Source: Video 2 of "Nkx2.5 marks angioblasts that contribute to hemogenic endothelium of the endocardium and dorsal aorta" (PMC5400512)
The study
The authors use enhancer reporters and live imaging in chick embryos, and genetic lineage tracing in mice, to study where early heart, vessel and blood progenitor cells come from and where they go.

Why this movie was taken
To follow cells carrying two cardiac enhancer reporters in one living chick embryo, cultured outside the egg. Plasmids were electroporated together at stage (St.) 3; the embryo was cultured overnight and filmed from St. 6 to St. 11-12. Red (RFP) reports a mouse Isl1 enhancer, green (GFP) a mouse Nkx2-5 enhancer; yellow means both signals overlap. Only electroporated cells can be labelled, and fluorescent protein can outlast enhancer activity. Single merged panel, no brightfield. Labels used: cc, cardiac crescent; lpm, lateral plate mesoderm; ee, extraembryonic; da, dorsal aorta; shf, second heart field. The first frame shows cc, lpm and ee. No clock or scale bar is visible in the two frames checked; frame interval not stated. Many frames are repeats, and the last is very dim, possibly an editing fade.

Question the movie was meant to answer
Where are cells with red, green or both signals, and how do their positions change as the embryo develops?

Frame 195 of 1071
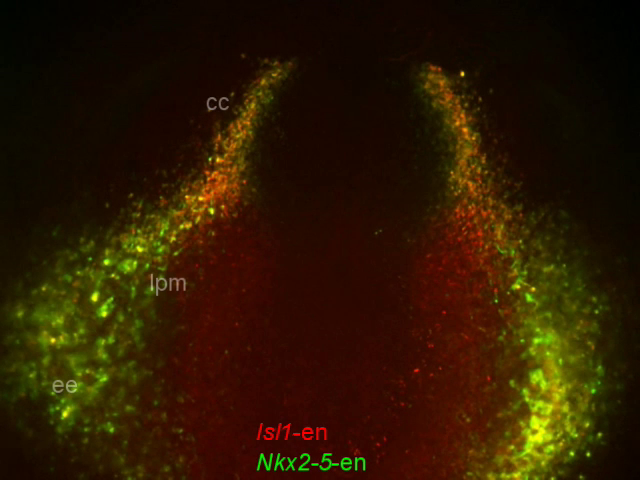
The bilateral mesoderm of this early chick embryo holds progenitors that will build heart, vessels and blood. From other work, cells leave the primitive streak, spread to either side and form the heart fields; as the foregut folds, the two sides meet at the ventral midline to make the heart tube, while more lateral and extraembryonic mesoderm forms the first vessels and blood. Isl1 and Nkx2-5 are transcription factors of cardiac progenitors, and here their enhancers drive RFP and GFP, so the film can ask whether cells that have used these enhancers all head for the heart.

At this stage the cardiac crescent is still two separate arms, with an unlabelled gap at the midline where fusion has yet to occur. Many crescent cells carry both reporters, with Isl1-en strongest toward the posterior part of each arm. The labelled population continues past the crescent into lateral and extraembryonic mesoderm, where Nkx2-5-en dominates and many cells carry both signals. Nkx2-5 enhancer activity therefore is not confined to heart-forming cells, and some of these cells are probably vascular or blood progenitors. Medial to them, Isl1-en gives a weak, diffuse signal with a few distinct cells; part of that haze may be background. Unlabelled cells may simply lack plasmid.

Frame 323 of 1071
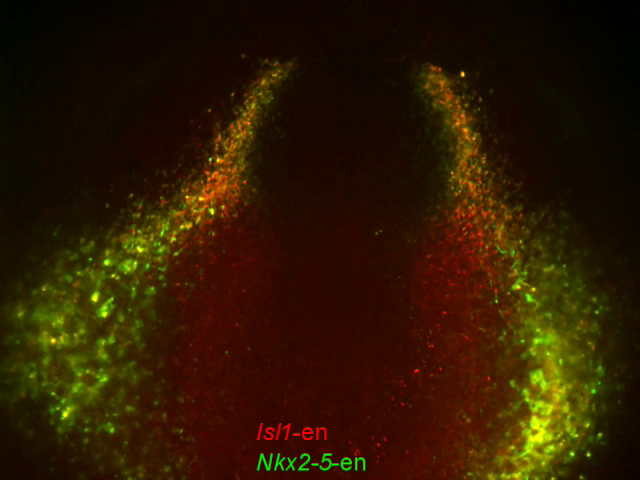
The embryo shows no visible progress over this interval. The two arms of the cardiac crescent remain apart, and individual cells in the lateral and extraembryonic mesoderm keep the same positions and the same balance of Isl1-en and Nkx2-5-en signal. Mesoderm cells at this stage are normally motile, so such an exact match most likely means one time point is being held for labelling. It is not evidence that the progenitors are stationary or that their enhancers are steady.

This remains the starting map for following them. With the labels gone, scattered Nkx2-5-en cells can be seen at the inner edge of the lateral plate, so the labelled population grades into the weakly Isl1-en-positive medial tissue. Farther out, some Nkx2-5-en cells sit in coarse clumps, unlike the fine-grained crescent. These could be early vascular or blood-forming aggregates, but patchy plasmid uptake or out-of-focus overlap could look the same.

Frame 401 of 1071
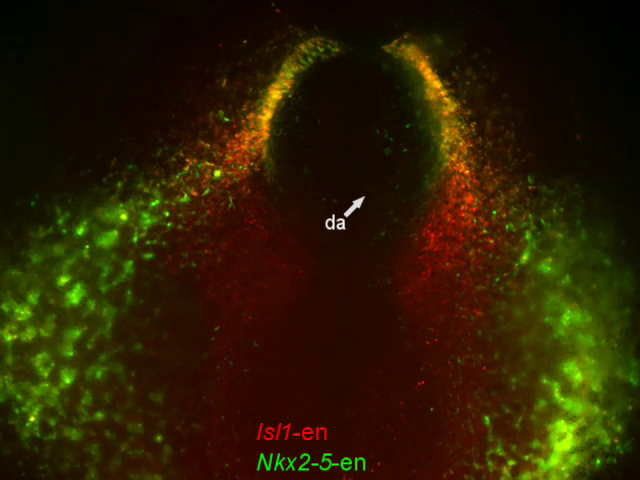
The heart fields are now converging on the ventral midline. The arms of the cardiac crescent bend inward until only a narrow gap separates their anterior tips. Their approach is gradual at first; later, scattered double-positive cells pack into smooth, bright bands, probably as splanchnic mesoderm becomes a compact epithelium and folds with the foregut. Folding also stacks cells along the line of view, so brightness alone does not prove stronger enhancer activity.

Behind the bands, Isl1-en strengthens, especially on one side, in probable second heart field progenitors. Extraembryonic clumps instead shift toward Nkx2-5-en: measured above the surrounding haze, their Isl1-en share falls gradually by about a third, suggesting that RFP fades as Isl1-en activity falls. The change looks larger because diffuse RFP-channel haze also drops late, even where no cells are labelled. The coarse clumps persist and partly link up, favouring real vascular or blood-forming aggregates over chance overlap.

Sparse Nkx2-5-en cells now appear medial to the crescent, where the dorsal aortae are marked. They are probably endothelial precursors, but whether they migrated in or switched on locally is unresolved.

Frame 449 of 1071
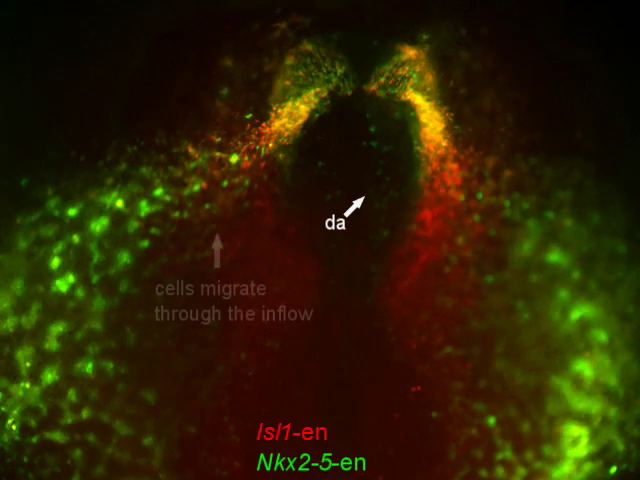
The foregut is closing from front to back, bringing the two heart primordia almost together at the ventral midline. The rim of its opening (the anterior intestinal portal) retreats tailward and narrows, while the crescent tips turn inward until only a slim gap remains. Ahead of the rim, each tip opens steadily into a broad, speckled sheet, probably the nascent heart tube. Nkx2-5-en predominates in one sheet, whereas the other keeps more Isl1-en. A dense double-positive band still borders the portal, and Isl1-en cells continue behind it, as expected if progenitors wait to be added at the inflow.

Laterally, Nkx2-5-en cells form a trail from extraembryonic mesoderm to this inflow, and the trail is being stretched. A bright cell at its inner end shifts toward the midline, but the cardiac arm beside it moves inward too, so folding may carry the cell passively. The extraembryonic clumps at the outer end instead drift away from the midline on both sides. Near the dorsal aorta, sparse Nkx2-5-en cells change shape and spacing, suggesting motility, though their origin remains unresolved.

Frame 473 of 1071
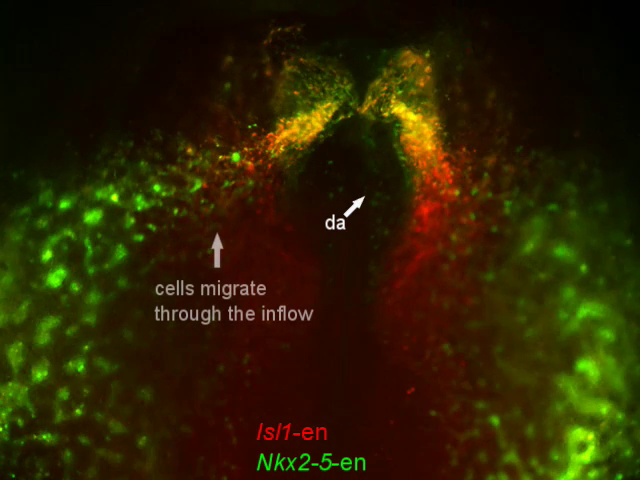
The two heart primordia now make contact at the ventral midline, beginning fusion into one heart tube. Their inner tips close the last slim gap just ahead of the anterior intestinal portal, while a V-shaped cleft remains farther forward. The portal rim continues tailward and the double-positive bands swing toward the transverse, as expected if advancing foregut closure draws the two sides together.

Thin Nkx2-5-en strands become clearer along the inner edges of these bands. They may be endocardial or other endothelial precursors, although focus could also reveal cells already there.

At the inflow, the bright Nkx2-5-en cell hardly moves while the neighbouring band shifts, so this interval does not itself show that cell entering the heart. Farther out, some extraembryonic clumps join into curved chains and the ring-like one persists, strengthening the case for an early vascular plexus. Nkx2-5-en cells near the dorsal aorta remain sparse, and some fade from view, so their paths stay unresolved.

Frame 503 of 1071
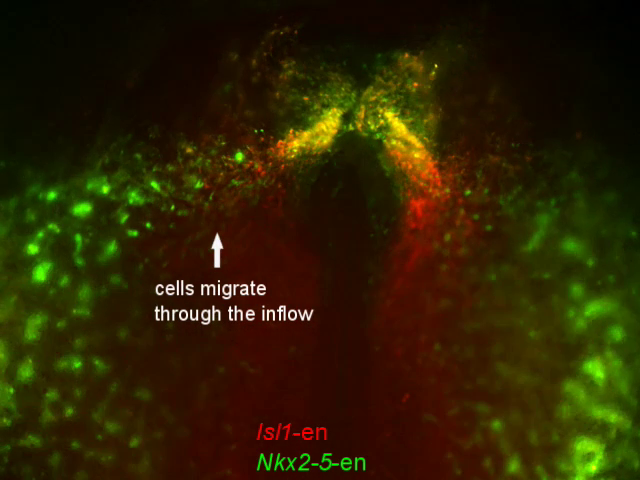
The two heart primordia are extending their contact along the ventral midline as foregut closure continues. The portal rim retreats tailward and narrows, the double-positive bands draw closer, and the cleft between the speckled sheets shrinks. A double-positive streak at the junction turns from oblique to nearly parallel with the midline, as expected if cells there are being drawn into the seam. Nkx2-5-en cells still line the rim, consistent with endocardial precursors.

The outlying tissue does the opposite: extraembryonic Nkx2-5-en clumps on both sides drift slightly away from the midline, probably as the membranes spread. Nkx2-5-en cells still bridge these clumps to the inflow, and the bright cell there edges only slightly toward the heart. Migration through the inflow, which the authors mark here, is therefore plausible for individual cells but not shown by bulk movement of the plexus.

Near the dorsal aorta, Nkx2-5-en cells almost vanish; the deepening foregut or a focus shift could hide them, so this does not show loss.

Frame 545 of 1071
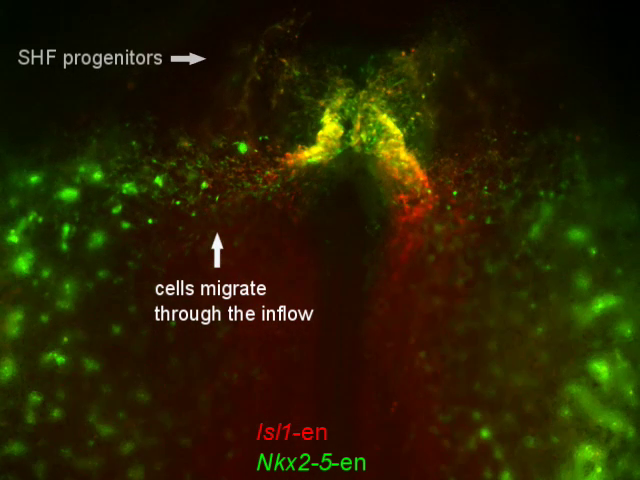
The two heart primordia are being reshaped from oblique arms into the walls of a short tube. The double-positive bands steepen toward the long axis, and one buckles into an elbow, slowly at first and most clearly at the end. Their outer ends move inward and tailward with the portal rim, so foregut folding probably keeps gathering inflow myocardium behind the tube. Nkx2-5-en cells stand out between the bands, where endocardium would form, and the midline streak persists, so the seam is not yet remodelled away.

The authors now mark second heart field progenitors as a sparse, mixed-reporter trail beside the front of the tube. My earlier placement behind the bands was therefore incomplete; those Isl1-en cells may be a posterior contribution.

The bright inflow cell shifts mainly headward, while the extraembryonic clumps spread outward, so plexus and heart keep separating. The trail between them stays populated, but no single cell is seen crossing into the heart.

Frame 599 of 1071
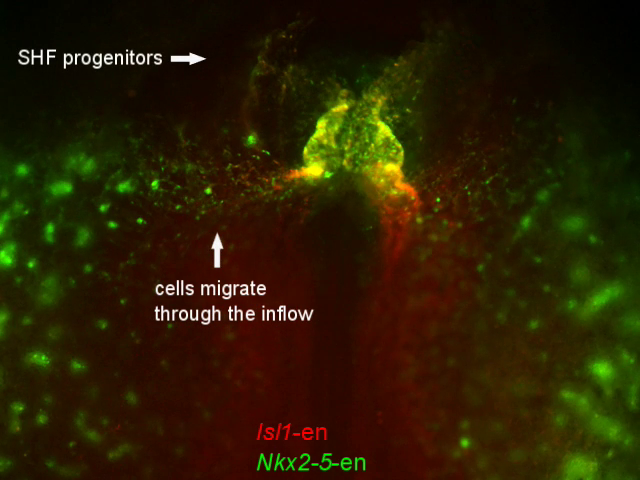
The paired primordia are merging into a single, bulging heart tube. Their double-positive walls bow outward: the elbow in one band rounds off first, then both sides form smooth, bright margins, probably myocardium seen edge-on. In other chick studies, fusion and cardiac jelly secreted beneath the myocardium expand the tube, and both could contribute here. The midline streak weakens late, suggesting that the seam is being remodelled, though tissue curving out of focus could also dim it.

The portal rim moves tailward, and the inflow arms narrow toward the midline behind a new constriction. Nkx2-5-en now dominates much of the tube, whereas Isl1-en stays strongest in the inflow arms. This fits Isl1-en activity declining as myocardium differentiates, with less mature cells at the inflow.

The bright Nkx2-5-en cell edges headward and inward but remains outside the tube, so it still does not demonstrate entry. The second heart field trail persists alongside. The extraembryonic clumps on that side continue to drift outward, whereas those on the opposite side now hardly move relative to the heart.

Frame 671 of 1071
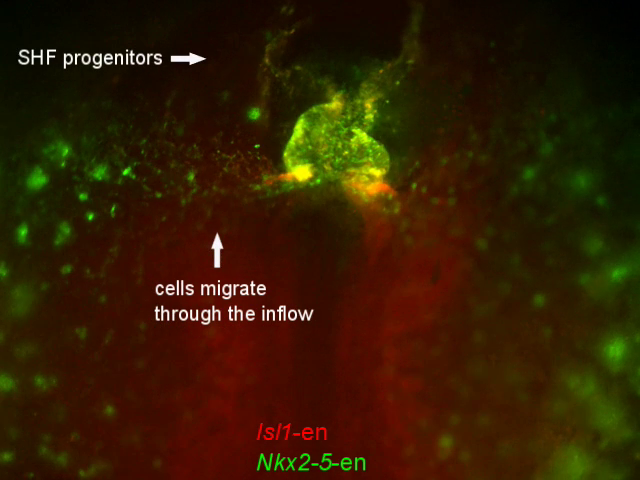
The heart tube is losing its left-right symmetry, probably as looping begins. It first broadens almost evenly; later one wall balloons outward while the opposite wall keeps only a small lobe with a notch at its front. If this is a ventral view, the bulge points to the embryo's right, the usual direction in chick (PMC4129494). The midline seam is no longer distinct, so the tube now behaves as one bending structure, although rotation out of focus could exaggerate the asymmetry.

The tube may also have started to beat. At one instant midway, and again faintly soon after, Isl1-en signal fringes the outer edges of both walls, as if the tube changed size between the two reporter exposures; simple drift would offset both walls the same way. In chick, beating begins in the still-straight tube (PMC5715694).

Nkx2-5-en dominates the tube slightly further, while Isl1-en persists at the inflow, whose arms shorten and swing transverse as foregut closure continues. The second heart field trails draw into narrower strands that meet the outflow end, a route by which progenitors could be added.

Fine Nkx2-5-en cells align into a streak along one inflow arm, consistent with venous or endocardial endothelium assembling there. This strengthens the case for an inflow route, but the bright cell still moves headward outside the tube, and the extraembryonic clumps keep drifting outward.

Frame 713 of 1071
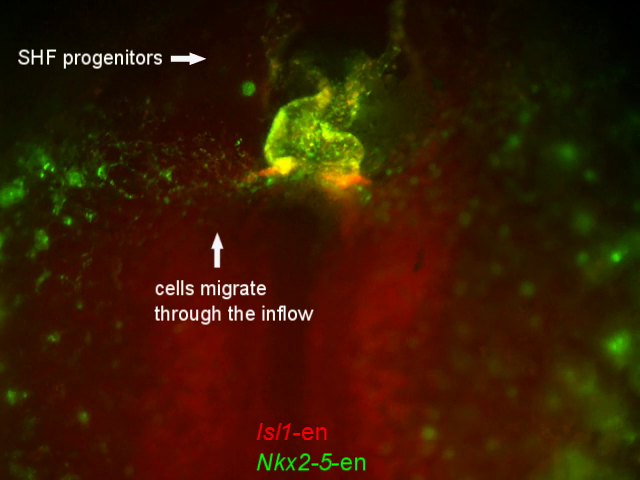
The heart tube is bending further, making a C-shaped loop probable. The bulging wall straightens along its side, while a deeper notch on the opposite side, nearest the outflow, leaves a rounded lobe behind it. The whole embryo also shifts sideways, so only positions relative to the heart count.

The sign of beating recurs. Isl1-en signal again fringes the outer edges of both walls, clearly once early in the interval and faintly once more, with matched walls in between. Such flickering fits a tube caught at different sizes in the two reporter exposures, though the sampling is too sparse to give a rate, and it need not mean bursts of Isl1-en activity.

The Isl1-en inflow arms become more transverse, still less advanced in reporter balance than the Nkx2-5-en-rich tube. The diffuse medial signal in the same channel brightens by about 40%, but unlabelled background rises equally, so this does not show new Isl1-en activity in axial tissue. The Nkx2-5-en streak beside one arm fades late, perhaps moving out of focus. The bright Nkx2-5-en cell continues headward and closer to the tube wall but stays outside it. The second heart field strands draw somewhat closer together, still reaching the outflow.

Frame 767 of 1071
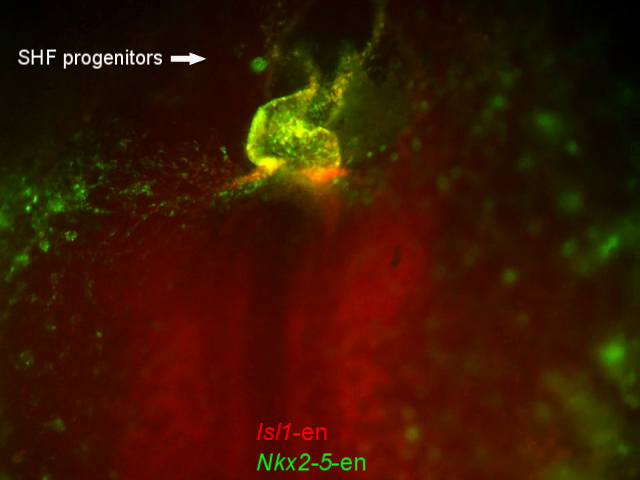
The inflow of the heart is now joined to the lateral plexus by a more continuous path. Nkx2-5-en cells line up in an oblique streak along one inflow arm and outward toward the extraembryonic clumps, which resolve into many small cells and short chains. The streak that faded earlier had therefore probably left focus, and part of this sharpening is refocusing too. The alignment suggests endothelium assembling the vitelline vein, though directed migration into the heart would also use this path. A shorter row of Nkx2-5-en cells appears beside the opposite inflow.

The tube keeps its C-like bend, slightly narrower. The second heart field strands converge further and the outflow narrows, consistent with progenitors being drawn in there, while Isl1-en stays strongest at the inflow.

The large, round Nkx2-5-en cell moves headward and inward, against the embryo's drift, to beside the outflow. It has bypassed the inflow, probably in another plane, so it is poor evidence for entry. No repeat of the possible beat is evident.

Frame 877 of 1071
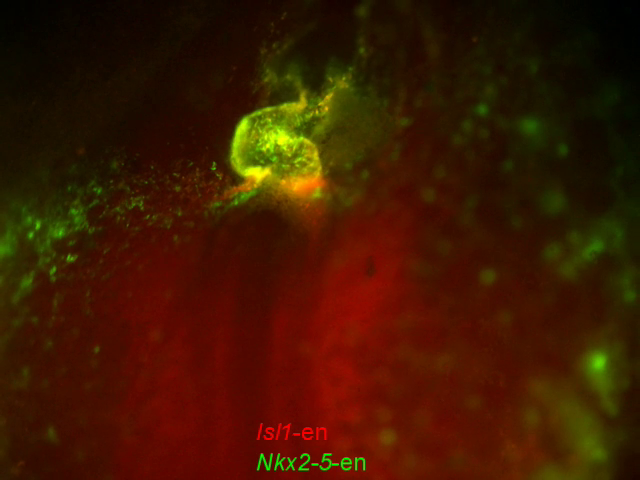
The heart keeps looping, while its inflow is consolidating. The bulging wall rounds off its angular front corner gradually, and the opposite lobe stays small and curled behind its notch. This fits continued bending, with rotation probably contributing. The reporter balance has settled: Nkx2-5-en still dominates the tube but gains no further ground, whereas Isl1-en persists in the inflow arms, supporting the idea that less mature myocardium lies there.

Along one arm, Nkx2-5-en cells pack into a shorter, thicker cord, most clearly midway, probably endothelium condensing at the venous inlet. The trail beyond stays populated, and the plexus on that side is no longer moving away from the heart; relative to the drifting embryo it even comes slightly closer, by roughly a tenth of the heart's width. A distinctive cell pair beside the tube merely travels with it, so individual entry remains unproven.

The round Nkx2-5-en cell reaches the second heart field strand near the outflow, then fades from view. The strands blur too, so defocus is as likely as incorporation.

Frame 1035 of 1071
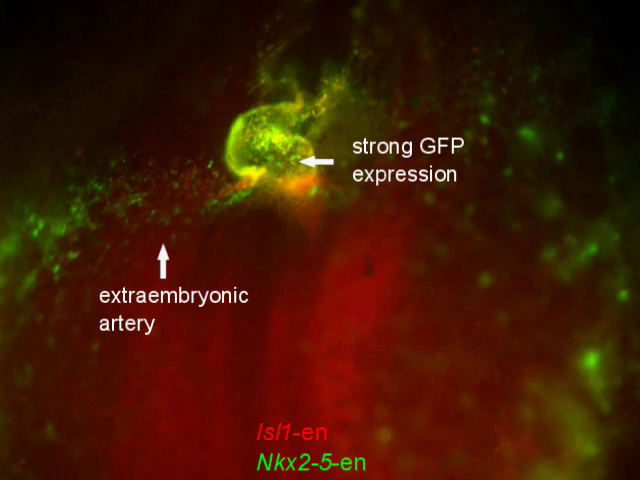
The looped heart now has a distinct set of strongly Nkx2-5-en-positive cells in its inflow half, which the authors mark as strong GFP expression. Separate bright cells stand out there as the small lobe loses its crisp rim, while Isl1-en stays strongest just behind, at the inlet. They are probably endocardial cells or myocardium with high reporter activity. Rotation, refocusing or beat phase could also have exposed them, so new enhancer activation is not shown.

The authors name the trail of Nkx2-5-en and mixed-reporter cells from plexus to inflow an extraembryonic artery. I had called this path a vitelline vein; its inflow connection fits a vein, but reporters cannot settle vessel identity. The heart draws slightly closer to that plexus, yet the cell pair still travels beside the tube. The film therefore supports vascular-heart continuity, not proven entry. These changes come early; the matching positions afterwards indicate a held image, not arrest.

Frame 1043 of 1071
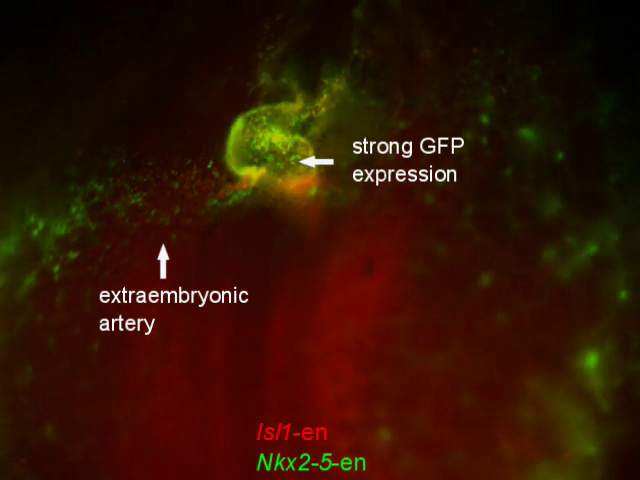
The embryo shows no further biological change here. The looped tube, the strongly Nkx2-5-en-positive cells in its inflow half, the Isl1-en-rich inlet and the cell trail to the extraembryonic plexus all keep their positions and shapes. Both reporters dim together across heart, vessels and the diffuse medial tissue while the labels stay bright, so this is almost certainly an editing fade on a held image, not enhancers shutting off, bleaching or cell death. Fluorescent proteins normally persist for hours, and a real fall would be unlikely to strike unrelated tissues in step.

This therefore remains the end map: Nkx2-5-en dominates the looped tube, Isl1-en is retained at the inlet, and Nkx2-5-en and mixed-reporter cells connect the inflow to the plexus. Whether individual cells along that path entered the heart is still open, and would need single-cell tracking or the lineage tracing done in mice.

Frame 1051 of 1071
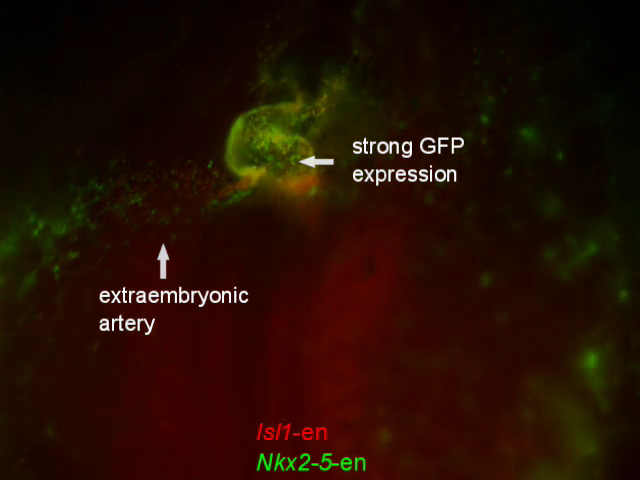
The embryo again shows no biological change. The looped heart, the strongly Nkx2-5-en-positive cells in its inflow half, the Isl1-en-rich inlet and the cell trail to the extraembryonic plexus all keep their shapes and positions while both reporters dim further. The drawn arrows now begin to grey as well, which fluorescent protein loss cannot explain. This strengthens the earlier reading of an editing fade over a held image.

The weakest signals, namely the diffuse medial Isl1-en haze and the sparse cells of the second heart field strands and vascular trail, approach invisibility first, while the heart still stands out. That order reflects how bright each tissue was to begin with. It should not be read as progenitors or vessel cells switching off Isl1-en or Nkx2-5-en before the myocardium does, so the end map, and the open question of whether individual cells entered the heart, stay as they were.

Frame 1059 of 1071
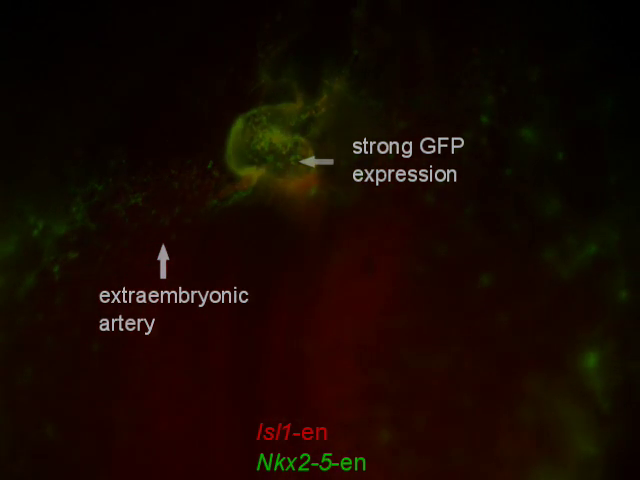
The embryo shows no biological change over this interval. The looped heart, its strongly Nkx2-5-en-positive inflow cells, the Isl1-en-rich inlet and the cell trail to the extraembryonic plexus keep their shapes and positions while both reporters dim steadily. The written labels now grey along with the arrows, so the whole picture is being faded; this all but settles the earlier reading and leaves no reason to invoke enhancer shutdown, bleaching or cell death.

Within the heart the reporter pattern survives the dimming: Nkx2-5-en still dominates the tube and Isl1-en still marks the inlet, with the Nkx2-5-en cord alongside one arm. The mixed-reporter trail now looks sparser only because its faint cells drop out first, so it should not be read as a vessel losing its link to the heart. The end map stands, and entry of individual cells remains unproven.

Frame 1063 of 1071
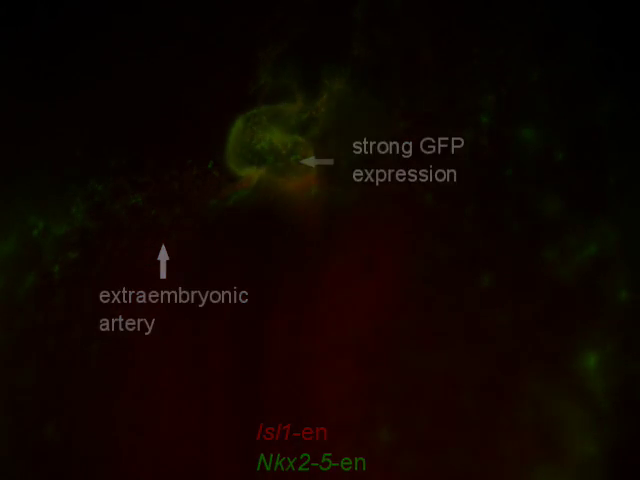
The embryo shows no biological change here. The looped heart, the strongly Nkx2-5-en-positive cells in its inflow half, the Isl1-en-rich inlet and the outlying extraembryonic clumps keep their shapes and positions, while both reporters and all the lettering darken together, as the editing fade on a held image continues.

Most of the mixed-reporter trail between plexus and inflow has now sunk close to background, leaving mainly its brighter Nkx2-5-en cells at the two ends. That apparent gap should not be read as the vessel separating from the heart, or as cells along it losing Isl1-en activity; the trail was simply dimmer than the tissues it joins. These frames add nothing on whether individual cells entered the heart, so the earlier end map, with continuity seen but entry unproven, still stands.

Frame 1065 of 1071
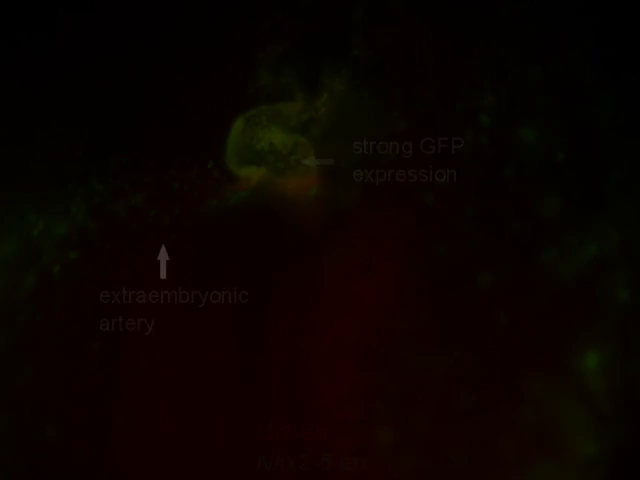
The embryo shows no biological change here. The looped heart, the Isl1-en-rich inlet and the extraembryonic clumps stay in place while both reporters and the lettering lose most of their remaining brightness together, so the editing fade on a held image is nearly complete.

The mixed-reporter trail persists at its earlier position: with brightness restored, small Nkx2-5-en and Isl1-en cells still dot the path from plexus to inflow. This supports the reading that its apparent gap was only dimming, not a vessel separating from the heart. The tube likewise remains Nkx2-5-en-rich beside an Isl1-en-rich inlet. The strongly Nkx2-5-en-positive cells are harder to tell apart, but at this signal level fine detail is lost to compression, so that says nothing about their enhancer activity. Whether individual cells entered the heart remains open.

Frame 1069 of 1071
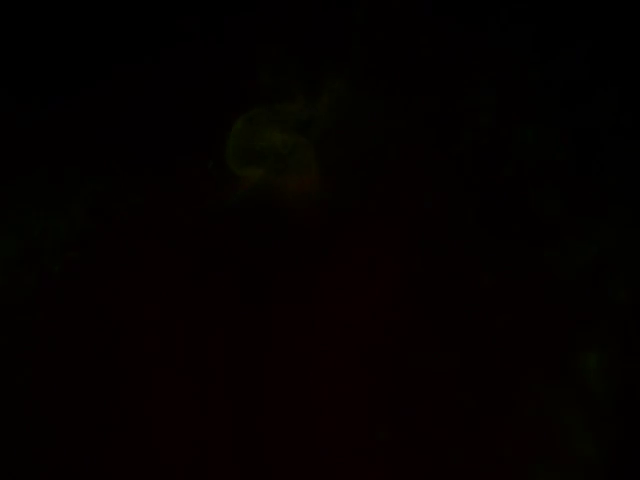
The embryo shows no biological change here. The looped heart keeps its outline and position, with the Nkx2-5-en-rich tube, the Isl1-en-rich inlet and the Nkx2-5-en cord along one inflow arm all still recognisable, as the editing fade on a held image takes both reporters almost to black and removes the lettering.

The mixed-reporter trail from plexus to inflow can no longer be resolved into cells, even with brightness restored, and the extraembryonic clumps merge into coarse patches. Compression erases such faint detail, so this does not show cells leaving the path or a vessel breaking up. The broad medial Isl1-en signal is equally uninformative about where that enhancer is active, since part of it may be background.

The film therefore ends with continuity between plexus and heart inflow seen, but entry of individual cells into the heart unproven.

